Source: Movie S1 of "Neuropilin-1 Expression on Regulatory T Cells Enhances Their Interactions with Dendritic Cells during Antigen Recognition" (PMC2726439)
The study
The authors co-culture mouse T cells with dendritic cells, film their contacts, and compare regulatory T cells with naive helper T (Th) cells. They also test what the surface molecule Neuropilin-1 does in these contacts.

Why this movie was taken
It is the Th cell example in the basic comparison; a companion movie shows regulatory T cells. Freshly isolated CD4+CD25- Th cells from mouse spleen were placed on a chambered coverslip at 37°C with immature dendritic cells (iDCs) grown from mouse bone marrow. No exogenous antigen, LPS or blocking antibody is indicated; the iDCs are apparently wild-type. The images are differential interference contrast (DIC), with no fluorescent marker; the two cell types are told apart by size and morphology, the iDCs generally being the larger cells. Single panel, cropped from a 6.6-fold larger field; 40× objective. Filming began after about 5 min; one frame every 10 s for 20 min, played 60 times faster than real time. No clock or scale bar.

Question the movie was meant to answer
How do Th cells and iDCs behave towards each other, do they make contact, and how long does each contact last?

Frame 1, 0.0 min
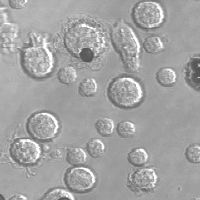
Two immune partners that normally meet in lymphoid tissue are settling together on glass: naive helper T cells, which carry antigen receptors, and immature dendritic cells, which display peptide on MHC class II. In lymph nodes, T cells crawl over dendritic cells, sampling them briefly; cognate antigen stops them and prolongs the contact, while adhesion molecules and weak self-peptide recognition can support shorter, antigen-independent contacts. No antigen has been added here, so the movie tests how readily Th cells touch iDCs, and how long they stay, without a deliberate stop signal.

About five minutes into co-culture, the iDCs are in mixed states. Several larger cells are still round and smooth, probably barely spread, whereas others extend ruffled veils or fine dendrites, one is elongated as if polarised, and one large, fringed cell carries a dark inclusion, perhaps ingested material. The Th cells, roughly half as wide, are mostly round, with no clear leading edge or uropod, as expected of resting lymphocytes. Most lie free or beside one another, but a few sit against iDCs, notably above a ruffled iDC and above a smooth one low in the field. One frame cannot distinguish adhesion from chance proximity; persistence and deformation at the interface will.

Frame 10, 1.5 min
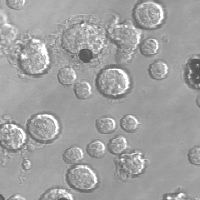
The iDCs are driving most of the activity, remodelling their surfaces within tens of seconds while the Th cells stay mostly round and shift only short distances. The elongated iDC shortens and broadens, spreading a ruffled front beside the inclusion-bearing iDC while its narrow tail persists. This is probably actin-driven protrusion coupled to myosin contraction, the kind of probing by which immature DCs survey their surroundings. A nearby Th cell now lies almost against its flank. Here the iDC's facing edge hardly moves; the Th cell shifts about a quarter of its own width toward it in the last 30-40 s, by its own motility or passively.

The best candidate for real adhesion is the ruffled iDC low in the field: it moves toward the central Th cells, and the Th cell above it moves the same way by about one lymphocyte diameter, briefly flattens and keeps almost the same spacing. Towing or pushing by the iDC is plausible, but independent Th motility is not excluded. The Th cell over the smooth iDC also stays close, without visible deformation. One free Th cell extends a small point, so these lymphocytes are not wholly inert.

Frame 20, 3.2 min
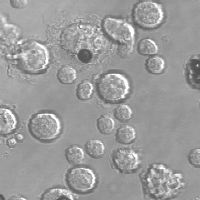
The iDCs are still doing most of the searching, and their encounters with Th cells are loose and reversible. The elongated iDC first pushes a broad lobe along its inclusion-bearing neighbour, then narrows it to a point and withdraws into a smooth, compact body with a residual veil. Actin-driven extension followed by actomyosin retraction would explain this cycle. It opens a gap beside the flanking Th cell, so that closeness did not become a stable contact. This Th cell then becomes dome-shaped, but next to another Th cell.

The Th cell above the low ruffled iDC keeps its spacing until about 2.9 min, then moves ahead as a gap opens. The pair had stayed together for nearly three minutes of shared movement, so a weak tether or a push by the iDC remains plausible. At the large round iDC, a small process bridges to the Th cell on one flank at about 2.7-3.0 min; that lymphocyte becomes pointed toward it, and a gap then reopens. Another Th cell shifts up toward the same iDC as it moves down, leaving them nearly touching. Meanwhile a heavily ruffled cell, probably an iDC, crawls in from below, adding a potential partner.

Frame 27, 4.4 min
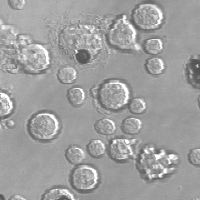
Th cells and iDCs are now touching more closely, but most encounters still slip or break. The clearest is at the large round iDC: as it advances toward the Th cell below it, that Th cell slides around to its flank within about half a minute, then stays against it. Weak adhesion that allows rolling or crawling over the surface would explain this, though the advancing iDC may simply have pushed the lymphocyte aside. Meanwhile a Th cell on the opposite side moves away, leaving the iDC's small veil facing empty space.

The low ruffled iDC approaches the Th cell above it and briefly meets it, but the Th cell moves off and a gap reopens, arguing against firm adhesion. The formerly elongated iDC spreads ruffles toward a neighbouring round iDC, then becomes angular, with one point extending upward and a small foot reaching almost to the flanking Th cell. That Th cell has lost its dome and shows no polarisation toward the foot. The incoming ruffled cell keeps advancing and now nearly meets the low iDC.

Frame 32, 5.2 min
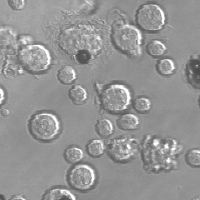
Contact between the Th cells and the iDCs is turning over on a scale of about a minute. The Th cell that had slid to the flank of the large round iDC stays there for most of this interval, then moves outward as a narrow gap opens, with no visible tether or deformation. It was probably a weak touch that never matured into firm integrin-based adhesion, as might be expected without added antigen. Another Th cell rises toward the underside of the same iDC and becomes oval along its surface; whether the two membranes actually touch is uncertain.

The iDCs keep probing. The large one draws its side veil into a sharp point, and the angular one replaces its upper point with a thin veil, while its foot shifts without capturing the flanking Th cell. That Th cell's lymphocyte neighbour drifts away, so their pairing was loose too. The low ruffled iDC spreads toward the Th cell beside it, while the incoming ruffled cell passes upward alongside without a lasting contact.

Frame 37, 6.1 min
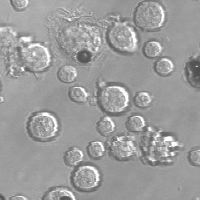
The large round iDC is now trading partners through brief surface touches and fine processes. The Th cell beneath it presses close to its underside for about 20 s, then slips off sideways and rounds up, so that encounter did not mature either. As it leaves, the incoming ruffled cell crawls upward and brings a protrusion to its edge, passing it almost directly to another potential partner.

A neighbouring Th cell becomes linked to the same iDC by a thin strand that lasts roughly 20 s and is no longer clear at the end, leaving the Th cell slightly pointed. It could be an iDC dendrite, a Th-cell process or a membrane tether pulled from a small adhesion. On the opposite side, the iDC's sharp point shrinks to a knob while a small lower veil reaches a Th cell that has drifted closer and tapered toward it, perhaps the start of a new contact.

The angular iDC withdraws its foot and most of its upper veil, moving away from the flanking Th cell without capturing it.

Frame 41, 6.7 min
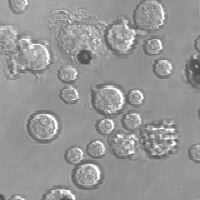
The possible new contact at the large round iDC fails quickly. The Th cell that had tapered toward its veil rounds up within about 20 s and moves away, ending beside another Th cell, while the iDC shifts toward it and pulls its veils in. The chase without capture suggests adhesion too weak to hold the lymphocyte. The Th cell left pointed by the strand also rounds up but stays close beneath, so any tether was short-lived. On the opposite flank, the Th cell that had detached drifts back until only a narrow gap remains. Weak contacts may therefore be revisited rather than simply ended.

The heavily ruffled cell loses its touch with the other Th cell within about 10 s but keeps crawling upward. The angular iDC resumes probing: in the last 10–20 s its surface roughens and it sends a process toward the neighbouring round iDC, passing over the flanking Th cell. The Th cell above the smooth iDC remains close, the steadiest pairing in view.

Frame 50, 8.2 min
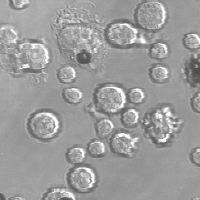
The iDCs are replacing broad ruffling with fewer, directed processes, and two of these now approach Th cells that earlier slipped away. The angular iDC smooths within about 20 s, then lengthens its single process in steps. The tip ends almost at the flanking Th cell, which shifts slightly away and stays round. Cortical contraction with actin growth confined to one site could produce this change. The large round iDC likewise extends a small lower veil, which by the end sends a strand toward the Th cell beneath. That Th cell briefly flattens, then becomes taller, but membrane contact is not certain. The Th cell that pressed on this underside about two minutes earlier comes back and lies against, or almost against, it at about 7.2-7.9 min before a narrow gap returns, so a partner once lost can be revisited.

The Th cell that had tapered toward this iDC's veil elongates toward it for about 30 s, then partly shortens without arriving, so lymphocytes can also deform without a lasting contact. The low iDC rounds up to a lateral tuft as the heavily ruffled cell moves on, widening their gap. The Th cell on the large iDC's flank and the one above the smooth iDC remain close without flattening: persistent proximity, but no sign of a spread, synapse-like interface.

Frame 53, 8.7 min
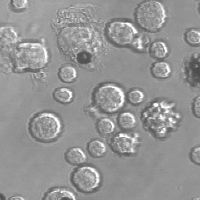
The angular iDC has reached its flanking Th cell, but the touch looks exploratory. Its process first lengthens, with the tip beside the lymphocyte, then within about 20 s shortens and broadens into a looped veil. The Th cell briefly becomes pointed, then tall, without flattening against it. Actin rearranging from a finger into a sheet would enlarge the sampled area. The second Th cell moves back up alongside the first, so that loose pair re-forms.

The smooth low iDC slides sideways while the Th cell above it shifts slightly the other way. They remain close, but the lymphocyte is not carried along, which weakens the case for firm adhesion in the steadiest pair. At the large round iDC, the strand toward the Th cell beneath fades without capture, and the adjacent Th cell withdraws. The Th cell that had elongated toward this iDC now travels away, so its earlier stretching was probably not the start of pursuit. The low iDC's tuft spreads into wider ruffles.

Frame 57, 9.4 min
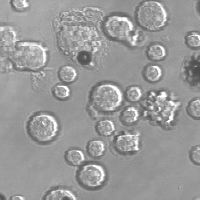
The angular iDC's touch on its flanking Th cell ends within about 20 s: the iDC shifts toward its inclusion-bearing neighbour, taking its looped veil with it, while the Th cell and its lymphocyte partner drift the other way. Neither membrane is visibly stretched, so few adhesive bonds probably formed. The inclusion-bearing iDC meanwhile extends its veil toward the angular iDC.

At the large round iDC, the Th cell beneath rises to the underside and stays close for about 20 s, then moves outward, its surface becoming slightly rougher. The heavily ruffled cell advances until its projections nearly reach this Th cell and the one on the iDC's flank, so both may be sampled next. The iDC spreads its lower veil into a thin apron along its base, without capturing the remaining Th cell below.

The low iDC fans out its ruffles, then gathers them into a square outline, probably by cortical contraction. The smooth low iDC moves sideways and slightly up, turning around the rim of its Th neighbour without opening a gap. The Th cell hardly moves and may itself be held by the glass, so weak adhesion fits the pair better than chance alone, although crowding could also keep them together.

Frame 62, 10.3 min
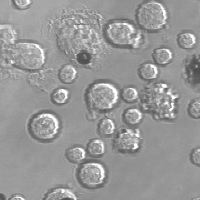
Attention shifts to a spread iDC whose earlier sampling I had not followed. From beneath its body, beside the inclusion-bearing iDC, it extends a very thin sheet toward a pair of Th cells. Within about 10-20 s the sheet has a strand-like tip, which ends just short of the lower Th cell. That Th cell separates from its partner and roughens before rounding up again, so touch is possible but capture is not shown. Actin-driven lamellar growth would let an anchored iDC sample well beyond its body.

The large round iDC shifts away from the heavily ruffled cell, and its flank Th cell shifts the same way, preserving their narrow gap. Weak tethering could explain this; drift of the whole field does not, because several neighbouring Th cells stay in place. The Th cell beneath moves outward. The ruffled cell turns upward without clearly engaging either, nearly reaching the lower Th cell of the other pair, whose members now touch.

The low iDC's square outline breaks into fresh ruffles within 10-20 s, so its contraction was transient.

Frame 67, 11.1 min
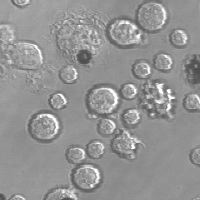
The spread iDC makes a second, longer reach for the lower Th cell of its nearby pair, and this one probably touches. Its thin sheet first rounds out, then sends a fine strand to the lymphocyte's upper edge for about 10-20 s. The Th cell becomes briefly angular, then moves slightly away as the strand fades and the sheet gathers into an irregular patch. Actin-driven growth and retraction would explain this cycle; any adhesion was too weak or brief to hold the lymphocyte.

The low iDC changes most, replacing all-round ruffles with a few pointed processes, including a long, curved, dendrite-like one. That process points into free space, while its upper projections nearly meet the Th cells above.

The large round iDC moves down, gathers its apron into small knobs and almost meets the Th cell beneath. Its flank Th cell shifts the opposite way, weakening the tethering idea. The ruffled cell keeps churning without capturing the Th pair above, which separates again. The angular iDC draws in its lateral veil.

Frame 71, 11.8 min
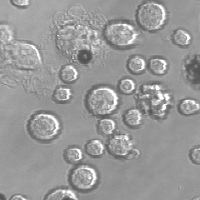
The iDCs are trading pointed, dendrite-like probes for compact bodies or broad veils, and the Th cells still slip past both. The low iDC keeps its long curved process for about 20 s, then within the next 20 s curls and shortens it into a looped fold as its body rounds, probably by actin disassembly with actomyosin contraction. The spread iDC does the opposite: its irregular patch re-expands into a wide, thin sheet. The lower Th cell beside it turns angular and moves up to rejoin its lymphocyte partner, so the sheet has not held it.

The heavily ruffled cell sends a fine projection to, or nearly to, the Th cell on the large round iDC's flank; about 10 s later that Th cell has rounded and shifted up, with no visible strand. The large iDC withdraws its basal knobs, while the Th cell beneath stays close. Another Th cell becomes pear-shaped, its narrow end away from the ruffled cell, so Th deformation need not mark iDC engagement.

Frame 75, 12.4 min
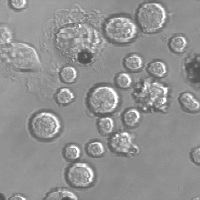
The heavily ruffled cell passes from one Th cell toward another. Its projections touch, or nearly touch, the Th cell on the large round iDC's flank for about 20 s; then a gap opens as that Th cell shifts up and stays round. Its upper ruffles meanwhile approach one member of the Th pair above, which moves down to meet them and becomes slightly pointed, although its point faces its lymphocyte partner. Serial sampling with weak adhesion still fits best.

The angular iDC absorbs its pointed tip within about 20 s, rounds and moves close to its iDC neighbour, probably through cortical contraction. The spread iDC's sheet shrinks and fades, while the lower Th cell leaves its partner and tapers away from it. The low iDC's looped fold condenses to a tuft.

The pear-shaped Th cell elongates and develops a waist without an iDC alongside, suggesting intrinsic lymphocyte motility. The smooth low iDC and its Th neighbour now shift the same way, keeping weak attachment possible.

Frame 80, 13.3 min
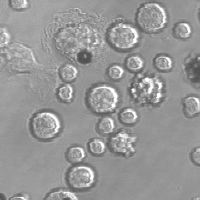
The heavily ruffled cell meets one Th cell, loses it and turns to the next within a minute, as expected of serial sampling with weak adhesion. Its upper projections meet or nearly meet the Th cell of the pair above for about 10 s; that lymphocyte then moves off and rounds up, with no visible tether. The ruffled cell crawls on and raises a small projection toward the other member, ending almost against it. The Th cell on the large round iDC's flank leaves both potential partners as a gap opens at about 13.3 min. It had kept close to the iDC for about six minutes while shifting around its upper contour, more like surface scanning or rolling than a brief touch, although no interface ever spread.

The spread iDC flattens and, in the last 10–20 s, re-extends a faint sheet and short point toward its Th pair. The lower Th cell narrows and rejoins its partner, but touch by the sheet is uncertain. The low iDC resorbs its tuft into coarse ruffles, while the angular iDC grows a small ruffled cap.

The waisted Th cell broadens again without an iDC, supporting intrinsic shape change.

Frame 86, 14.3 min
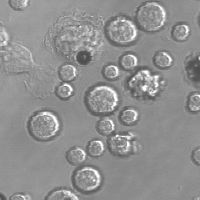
The heavily ruffled cell is again switching between Th cells without holding either. The Th cell it had lost moves back toward its upper ruffles within about 10 s, close enough for a brief touch, then tilts and elongates as a gap opens, and rounds up by the end. That stretch outlasts the approach, so intrinsic motility explains it as well as a pull. The ruffled cell's surface splits into two lobes, then gathers again as it advances, ending almost against the other Th cell, which shifts aside. Actin-driven ruffling followed by cortical contraction would account for this.

The smooth low iDC slides sideways while its Th neighbour hardly moves, yet the spacing between them does not change. The iDC again turns around the lymphocyte instead of leaving it, as weak adhesion or crowding would allow.

The low iDC smooths on one side and concentrates its protrusion into a lateral veil and an upper ridge nearly reaching the Th cell above. The spread iDC enlarges its thin sheet beside its Th pair. From about 13.9 min the sheet's edge, with a fine strand, reaches or nearly reaches the lower Th cell, which tilts and becomes squared before rounding by the end. The angular iDC loses its cap and moves away from the Th cells.

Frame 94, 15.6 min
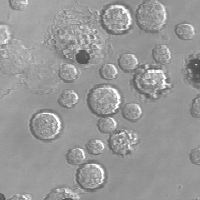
The heavily ruffled cell has settled into one of its longer encounters. For nearly a minute its edge stays against, or almost against, the Th cell on the side nearer the inclusion-bearing iDC, with perhaps a narrow gap near the end. That lymphocyte barely moves and does not spread, while the other Th cell it had been sampling drifts away. Repeated ruffling could renew weak touches without firm adhesion.

The spread iDC's sheet reaches the lower Th cell early, but within about 30 s that Th cell moves off and remains apart from its lymphocyte partner. A focus shift at 14.5–14.8 min flattens cell relief and makes later sheet edges unreliable, so I do not read it as cell spreading.

The low iDC replaces its lateral veil with ruffles over much of its surface, probably through renewed cortical actin growth. The angular iDC continues away from the Th cells. The smooth low iDC moves up and to one side around its Th neighbour, keeping the same close spacing, so this pairing outlasts the local movement even though neither cell spreads.

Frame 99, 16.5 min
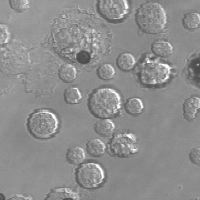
The heavily ruffled cell is breaking off its longer encounter and reaching for its former partner. Its edge stays on, or almost on, the Th cell nearer the inclusion-bearing iDC until about 16.1 min, when a short process still appears to bridge them. Over the next 20 s a gap opens, and the Th cell remains round. Meanwhile the ruffled cell loses its lower projections, advances and raises a knob almost to the Th cell above, which turns from upright to a flattened oval facing it. That could be early adhesion, but intrinsic shape change is equally possible.

The Th cell beneath the large round iDC is still close to its underside, where it has remained for about five minutes. It hardly moves, and neighbouring Th cells are equally still, so field drift does not explain the pairing. Weak adhesion is possible, or simply an iDC resting beside a lymphocyte held on the glass.

The low iDC smooths one side and gathers its ruffles into lateral folds, probably through local actin remodelling. The lower Th cell beside the spread iDC's sheet moves toward its lymphocyte partner, no nearer the sheet, and becomes angular. Another Th cell develops a notch with no iDC visible alongside, again suggesting intrinsic motility. The angular iDC withdraws further.

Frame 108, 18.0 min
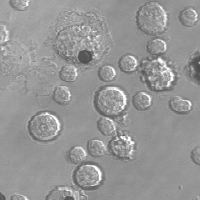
The large round iDC is probing again at its base, where it shares a Th cell with the low iDC. Within about 20 s it extends a small, thin veil past the Th cell beneath it toward the low iDC, and the veil persists. That lymphocyte stays close, then tilts and tapers toward the low iDC's upper processes by the end. This could be an early touch or intrinsic deformation. The low iDC meanwhile raises a lateral point and withdraws it into short, all-round ruffles, consistent with rapid actin turnover.

The large iDC's other Th neighbour meets or nearly meets its flank until about 17.1-17.3 min, then moves away unstretched. The heavily ruffled cell returns for roughly 30 s to the Th cell nearer the inclusion-bearing iDC, the partner of its longer encounter, before a narrow gap reopens. The Th cell above it rounds up, so its earlier flattening did not mature into a spread contact.

The lower Th cell moves toward the spread iDC's sheet, so approach is not solely iDC-driven. The notched Th cell travels and becomes two-lobed without an iDC alongside, further supporting intrinsic motility.

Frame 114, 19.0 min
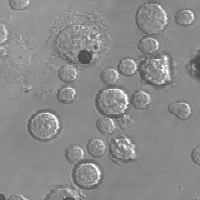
The heavily ruffled cell is now meeting two Th cells at once, with neither visibly forming a spread contact. It gathers its fringe into a squarer body with a sharp lateral ridge, probably through cortical contraction, while shifting toward both. The Th cell above stays on or almost on its upper edge for most of the minute, slides along it and ends as a flattened oval in the space below another large iDC. The second Th cell, nearer the inclusion-bearing iDC, approaches its flank and meets or nearly meets it by 18.8 min, still round. Slow sliding suggests weak adhesion, or simply crowding.

The low iDC's upper processes reach the Th cell above it for about 20-30 s, to roughly 18.5 min. The iDC then contracts them into an angular body, and the Th cell rounds up beneath the large iDC, whose basal veil condenses into a small lobe. On that iDC's upper side, the Th cell that left it at about 13 min comes back and closes the gap by 19.0 min, another revisit.

A thin strand at the edge of the spread iDC's sheet reaches or nearly reaches the lower Th cell at about 18.0-18.2 min. The Th cell then moves off and the strand breaks into beads, as retracting membrane might, so capture is again absent. The two-lobed Th cell broadens, then tapers without an iDC alongside.

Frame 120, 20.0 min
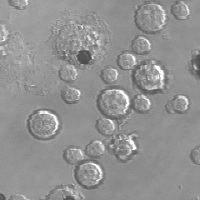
By the end of filming, the Th cells and iDCs are still trading partners. The heavily ruffled cell leaves the Th cell above within about 40 s: it rounds up, probably by cortical contraction, and moves toward the Th cell on the large round iDC's flank, ending just short of it. The Th cell it left slips aside, rounds up and comes to rest beside the second Th cell, so its flattening was reversible. That second Th cell stays on or almost on the ruffled cell's edge, without spreading.

The large iDC's basal lobe thins into a wavy strand in the last 20 s, pointing toward the low iDC, which grows a hooked process; joining is not clear. The Th cell between them stays round, and the Th cell that came back to the large iDC's upper edge remains close. The spread iDC's beaded strand fades as its lower Th neighbour moves off, and the two-lobed Th cell keeps reshaping alone.

Across 20 minutes, iDCs do most of the visible probing, while some Th cells travel and others stay in place. Many apparent touches last from about 10 s to a minute, but a few pairs stay apposed for minutes, one throughout. None develops a spread, synapse-like interface, consistent with weak adhesion without added antigen.

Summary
Immature dendritic cells search by remodelling their actin-rich surfaces, while the naive Th cells differ: some travel two to three of their own diameters and change shape, and others stay almost fixed. No antigen was added, so little should favour a stop signal or synapse.

From 0 to 6 min, the elongated iDC contracted and repeatedly put out ruffles, one Th cell moved with the low ruffled iDC for nearly 3 min, and the large round iDC met and lost several Th cells. From 8 to 12 min, directed processes and thin sheets reached, or nearly reached, Th cells, then withdrew. From about 5 min, a heavily ruffled cell, probably an iDC, travelled several Th-cell diameters past the large iDC and approached one lymphocyte after another. Its longest encounters, at about 15–16 and 18–19 min, ended without a spread interface.

One Th cell crept more than a third of the way around the large round iDC between about 3 and 13 min, with a break at 5.4–6.7 min, left, and was back against it by 19.0 min. Field drift does not explain such pairings, because neighbouring Th cells stayed in place. Weak adhesion is the best explanation, with crowding and glass-bound Th cells as alternatives; the molecules are not shown.

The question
Partly answered. Th cells and iDCs meet often, with iDCs doing most of the visible probing. Many apparent touches last about 10 s to a minute, as at 5.2–6.1, 8.7–9.4 and 15–16.5 min, and repeat visits are common.

A few pairs last much longer. The Th cell above the smooth iDC keeps nearly constant, close spacing for all 20 min, even as the iDC turns around it. Another stays beside the inclusion-bearing iDC's veil throughout, one sits under the large round iDC from about 11 min to the end, and the creeping Th cell stayed close for about 6 min in one stretch. None flattens into a broad interface. In the companion regulatory T cell movie, by contrast, two small cells stay pressed on one iDC throughout, one flattened along it; a single field each cannot establish a difference.

DIC cannot separate touch from a narrow gap, the first 5 min are missing, and identity rests on morphology. A reliable duration distribution needs more fields and a membrane label.

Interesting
1. The spread iDC changes from a domed body (0.0–10.3 min) to a very flat one (14.3 and 20.0 min) with a broad sheet beside two Th cells. It may be spreading on glass to enlarge its sampling area. I am fairly sure of the flattening, which begins before the focus shift at 14.5 min, less of its function; damage is possible. Test with a membrane dye, a viability dye and interference reflection microscopy.

2. The heavily ruffled cell travels about six Th-cell diameters without a lasting long axis. This could be bleb- or ruffle-driven movement that supports serial sampling. Movement is clear; identity and mechanism are uncertain. Test with CD11c labelling, an actin reporter, and myosin or Arp2/3 inhibitors.

3. Th cells differ: one becomes two-lobed by 20.0 min with no iDC alongside, several move two to three diameters, and at least three stay within about a fifth of a diameter of where they began. Subsets may differ in intrinsic motility or glass adhesion, and a fixed Th cell beside an iDC could pass for a long contact. Confidence is moderate; cell stress could contribute. Test by tracking Th cells alone on different coatings, with viability, CD44 and CD62L labels.

